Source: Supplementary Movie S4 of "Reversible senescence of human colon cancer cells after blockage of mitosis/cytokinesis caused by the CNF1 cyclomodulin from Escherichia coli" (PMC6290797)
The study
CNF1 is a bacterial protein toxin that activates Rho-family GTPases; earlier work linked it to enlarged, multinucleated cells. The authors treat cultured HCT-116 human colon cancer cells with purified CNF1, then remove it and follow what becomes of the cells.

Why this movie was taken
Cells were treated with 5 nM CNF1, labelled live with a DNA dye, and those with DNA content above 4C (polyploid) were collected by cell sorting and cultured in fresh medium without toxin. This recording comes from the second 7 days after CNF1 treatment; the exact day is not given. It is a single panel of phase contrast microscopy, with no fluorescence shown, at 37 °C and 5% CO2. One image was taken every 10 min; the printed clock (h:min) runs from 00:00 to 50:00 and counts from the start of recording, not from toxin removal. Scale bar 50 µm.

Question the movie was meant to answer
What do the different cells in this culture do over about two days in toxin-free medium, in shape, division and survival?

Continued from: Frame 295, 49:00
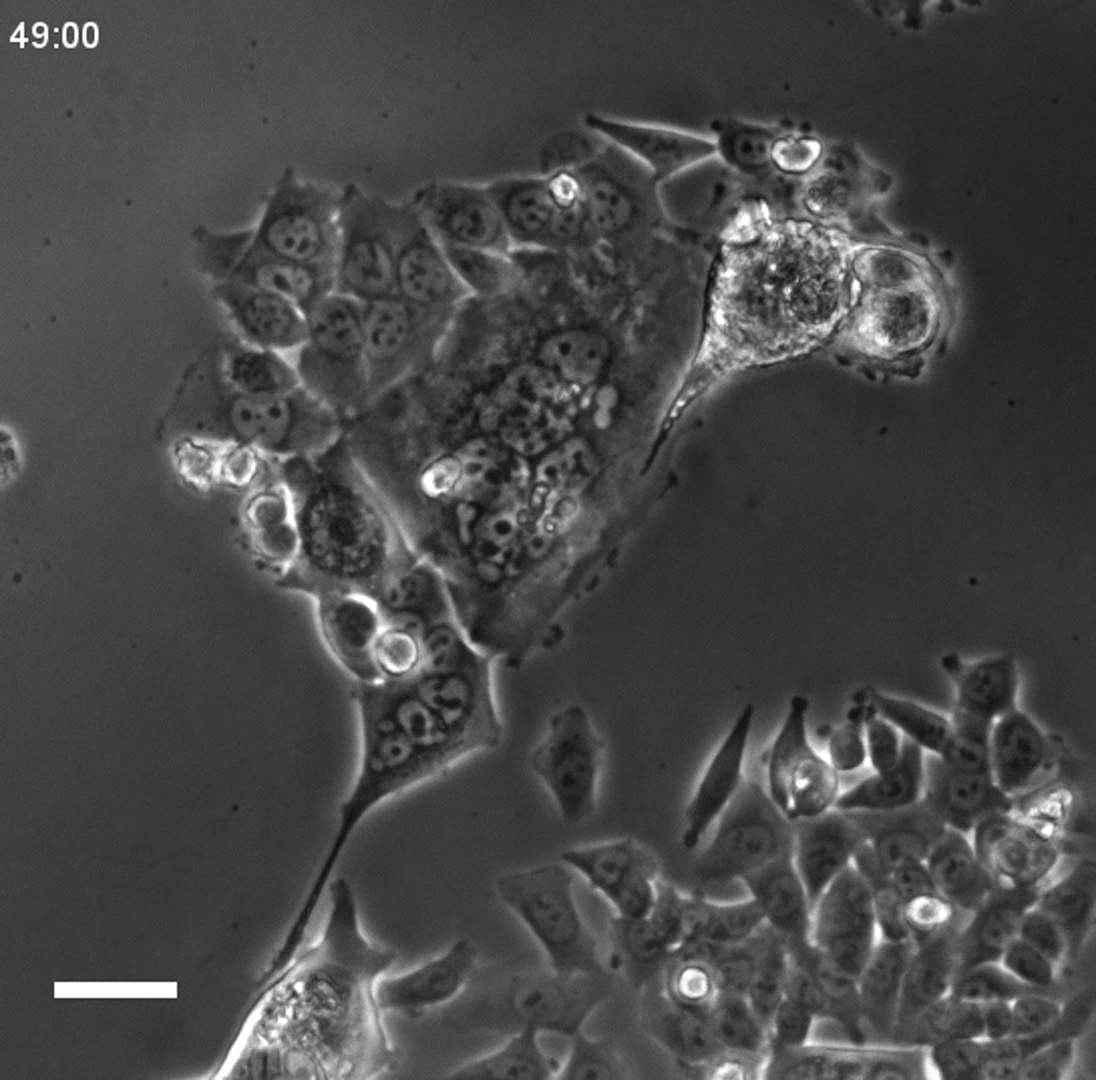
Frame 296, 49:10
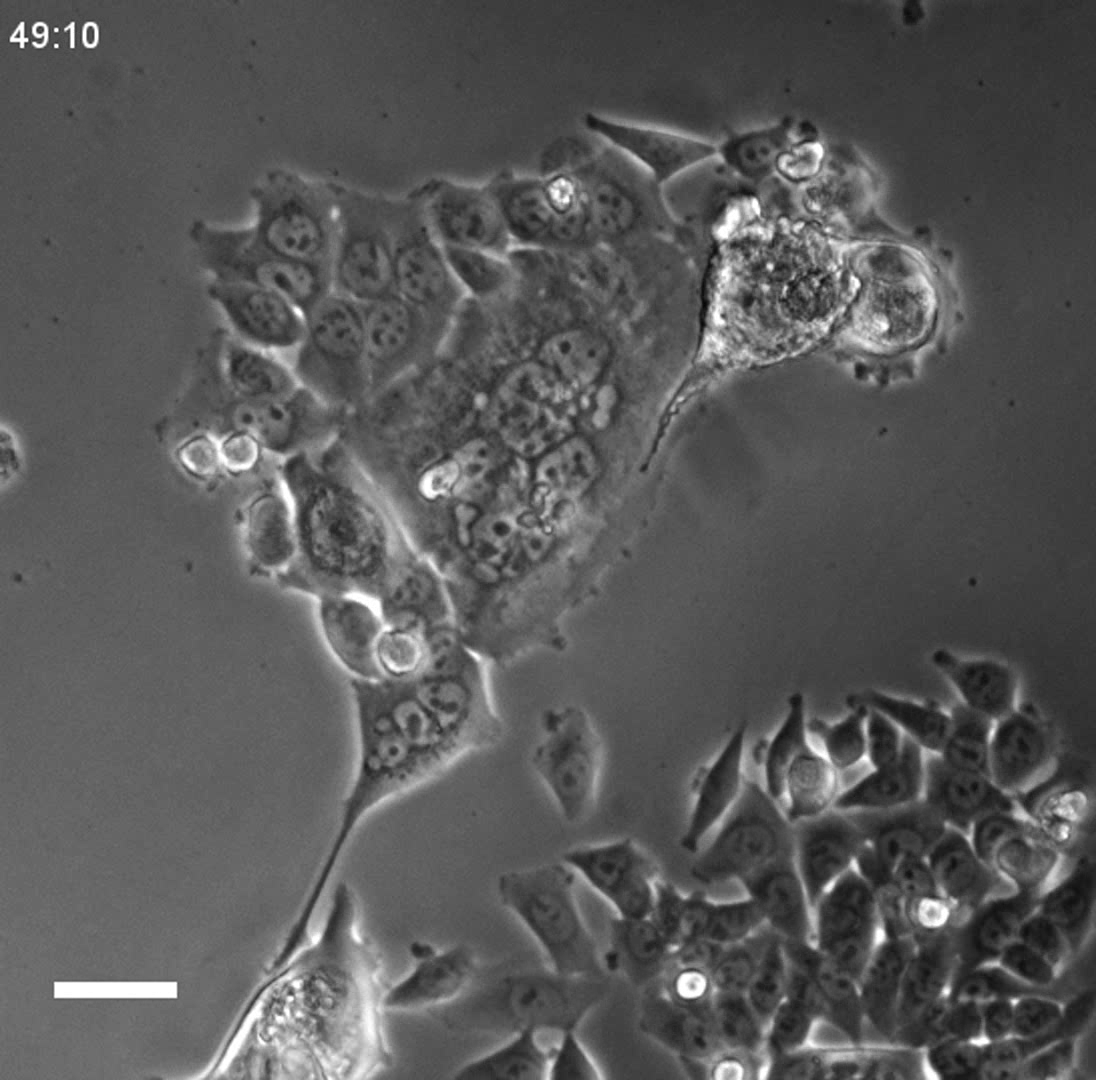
The small cells are finishing recent divisions, while the enlarged cells adjust tension and still produce no daughters. At the cluster's outer edge, the two ragged bodies become smooth, similar spheres, as expected when cortical blebbing subsides after cleavage. This favours daughters over apoptotic fragments, but only respreading would settle it. The pair beside the mononucleate cell flattens into what looks like one oval outline, so overlapping daughters and furrow regression both remain possible.

The boundary between the two outlines in the upper large sphere fades, which again argues against cleavage, though a small focus shift may contribute. The granular cell stays contracted on its beaded tail. The isolated giant draws in its side protrusion and becomes more tapered, probably through actomyosin contraction, while the elongated multinucleate cell keeps its thin tail against it and its unequal nuclei. The five-nucleus giant remains in interphase, ruffling along its free margin.

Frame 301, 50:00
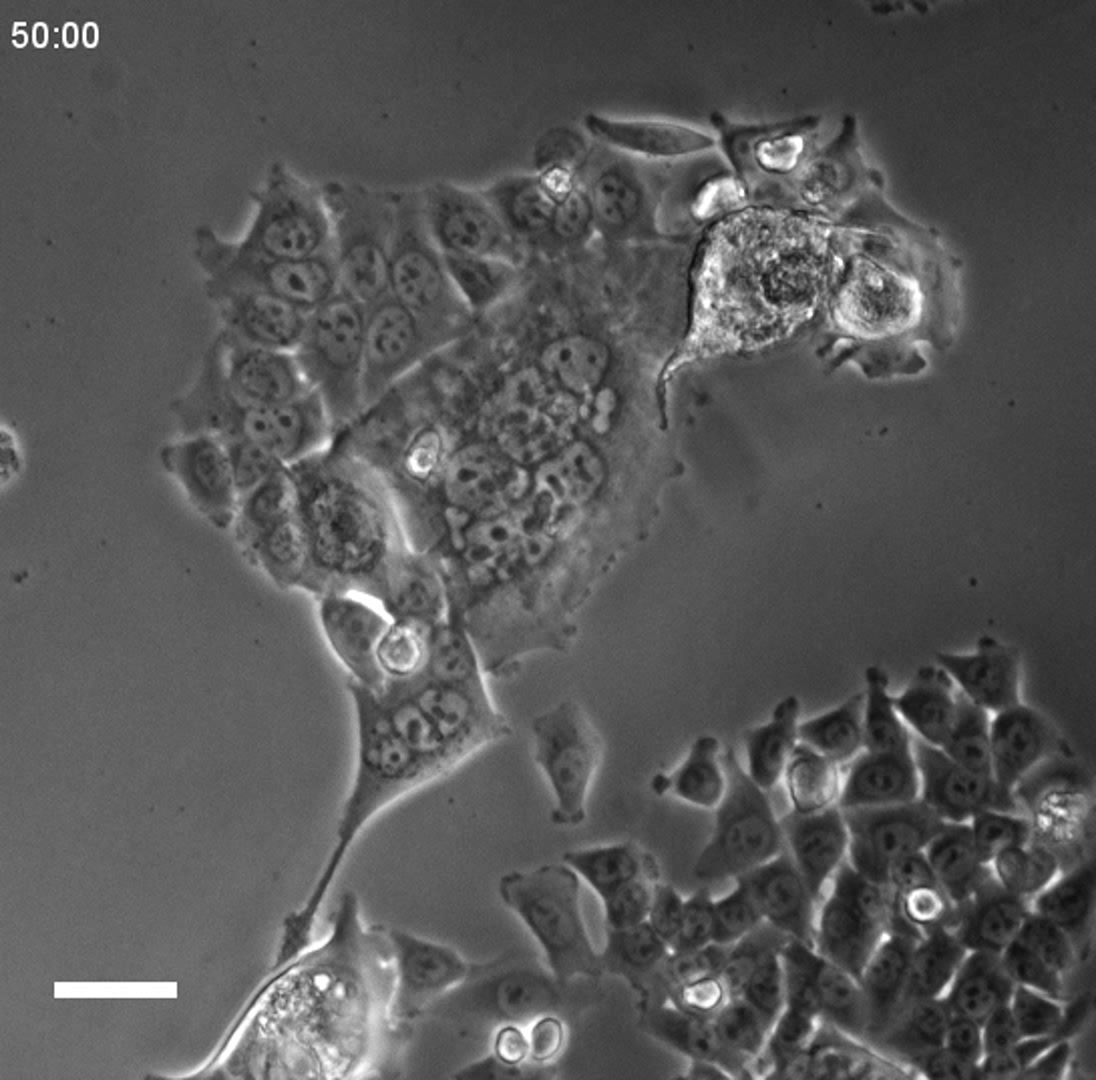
The small cells end the recording still dividing, while the enlarged cells remain alive or contracted without daughters. The two smooth spheres at the cluster's outer edge flatten between 49:30 and 49:40 into dark cells, settling that this was a division and not death. The oval pair beside the mononucleate cell now shows two nuclei, so chromosome segregation worked, although a binucleate cell is not excluded. Beside the second island, a cell that rounded by 49:20 is paired by 50:00, a fast, probably bipolar mitosis.

The upper large sphere shrinks to an angular core within a wider ruffled lamella, suggesting respreading without cleavage. The granular cell stays contracted and its tail shortens, as expected of sustained actomyosin tension. The bright body on the five-nucleus giant, which is the small cell that rounded on its flank near 41:40 and never cleaved, narrows and shifts about 11 µm off a nucleus. That fits a dead cell being carried over or taken into the giant.

Over 50 hours, proliferation came from small cells; no giant visibly produced them here, so their origin remains open.

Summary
CNF1 locks Rho, Rac and Cdc42 in their active state, and earlier work links this to spreading, failed cytokinesis and polyploidy. Days after toxin treatment, the culture holds two populations. Small cells round, cleave usually within about an hour and respread from about 02:00 to 50:00. Both islands grow, the second to several times its starting number, although a few small cells die. Not every small cell succeeds: one cleaves at 00:40, rejoins by 02:20 and is an elongated multinucleate cell by 14:20, and another probably rejoins after 43:20.

The enlarged cells remodel actin and adhesion without producing visible daughters. The biggest rounded cell flattens undivided by 01:20 into a multinucleate cell, then repeatedly contracts and respreads. From 47:30 it stays collapsed. The five-nucleus giant remains spread in apparent interphase throughout and gathers small nucleus-like bodies around its nuclei; the large mononucleate cell also persists undivided. A large cell on the giant's flank rounds by 03:50, loses its spherical shape at 10:40 while staying thick, becomes a sphere again by 22:20 and lowers only near 50:00, never dividing.

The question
The movie answers partly. Small cells divide and respread repeatedly (05:00–06:40, 23:00–25:40, 30:40–33:10, 49:00–50:00), so proliferation without toxin is clear. Large cells survive for most or all of the recording, change shape and sometimes round for hours, but none visibly divides (01:20, 10:40, 14:20, 25:40, 37:20, 50:00). Their rounding could be mitotic arrest or stress. Death appears limited to some small bodies, while the contracted granular cell's fate is open at 50:00. The origin of the small cells is not answered: they already surround the giants at 00:00, so earlier division of polyploid cells and diploid cells escaping sorting both remain possible. The companion recording from the first 7 days leaves the first option open, since an enlarged cell there rounds at 06:10 and appears as two cells by 09:10.

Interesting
1. The granular cell alternates collapse (12:30, 30:40, 34:30, 39:40, 47:30) with lamella regrowth. This may reflect Rho–Rac feedback persisting after toxin treatment. The cycling is clear and its cause is a guess. Rho and Rac biosensors, with ROCK or Rac inhibition in washed and untreated polyploid cells, would test it.

2. The five-nucleus giant seems to take up neighbours: a dead remnant moves about 35 µm inward by 28:00 and shrinks by 33:10, a dark body with nucleolus-like spots at its lower edge rounds at 42:30 and crumples, and a small cell that rounded at 41:40 ends over its nuclei. Giants might gain nutrients this way. Confidence is moderate to low, since bodies may ride on or under the cell. pH-sensitive labelling of neighbours with confocal imaging would distinguish these.

3. Small cells may regenerate polyploid ones through furrow regression. The cell that rejoins by 02:20 can be followed every 10 min until several nuclei show at 14:20, and a second probably rejoins at 44:10. Confidence is moderate for the first, because its DNA is not seen. Histone and membrane reporters with single-cell lineage tracking, including DNA content, would test it.

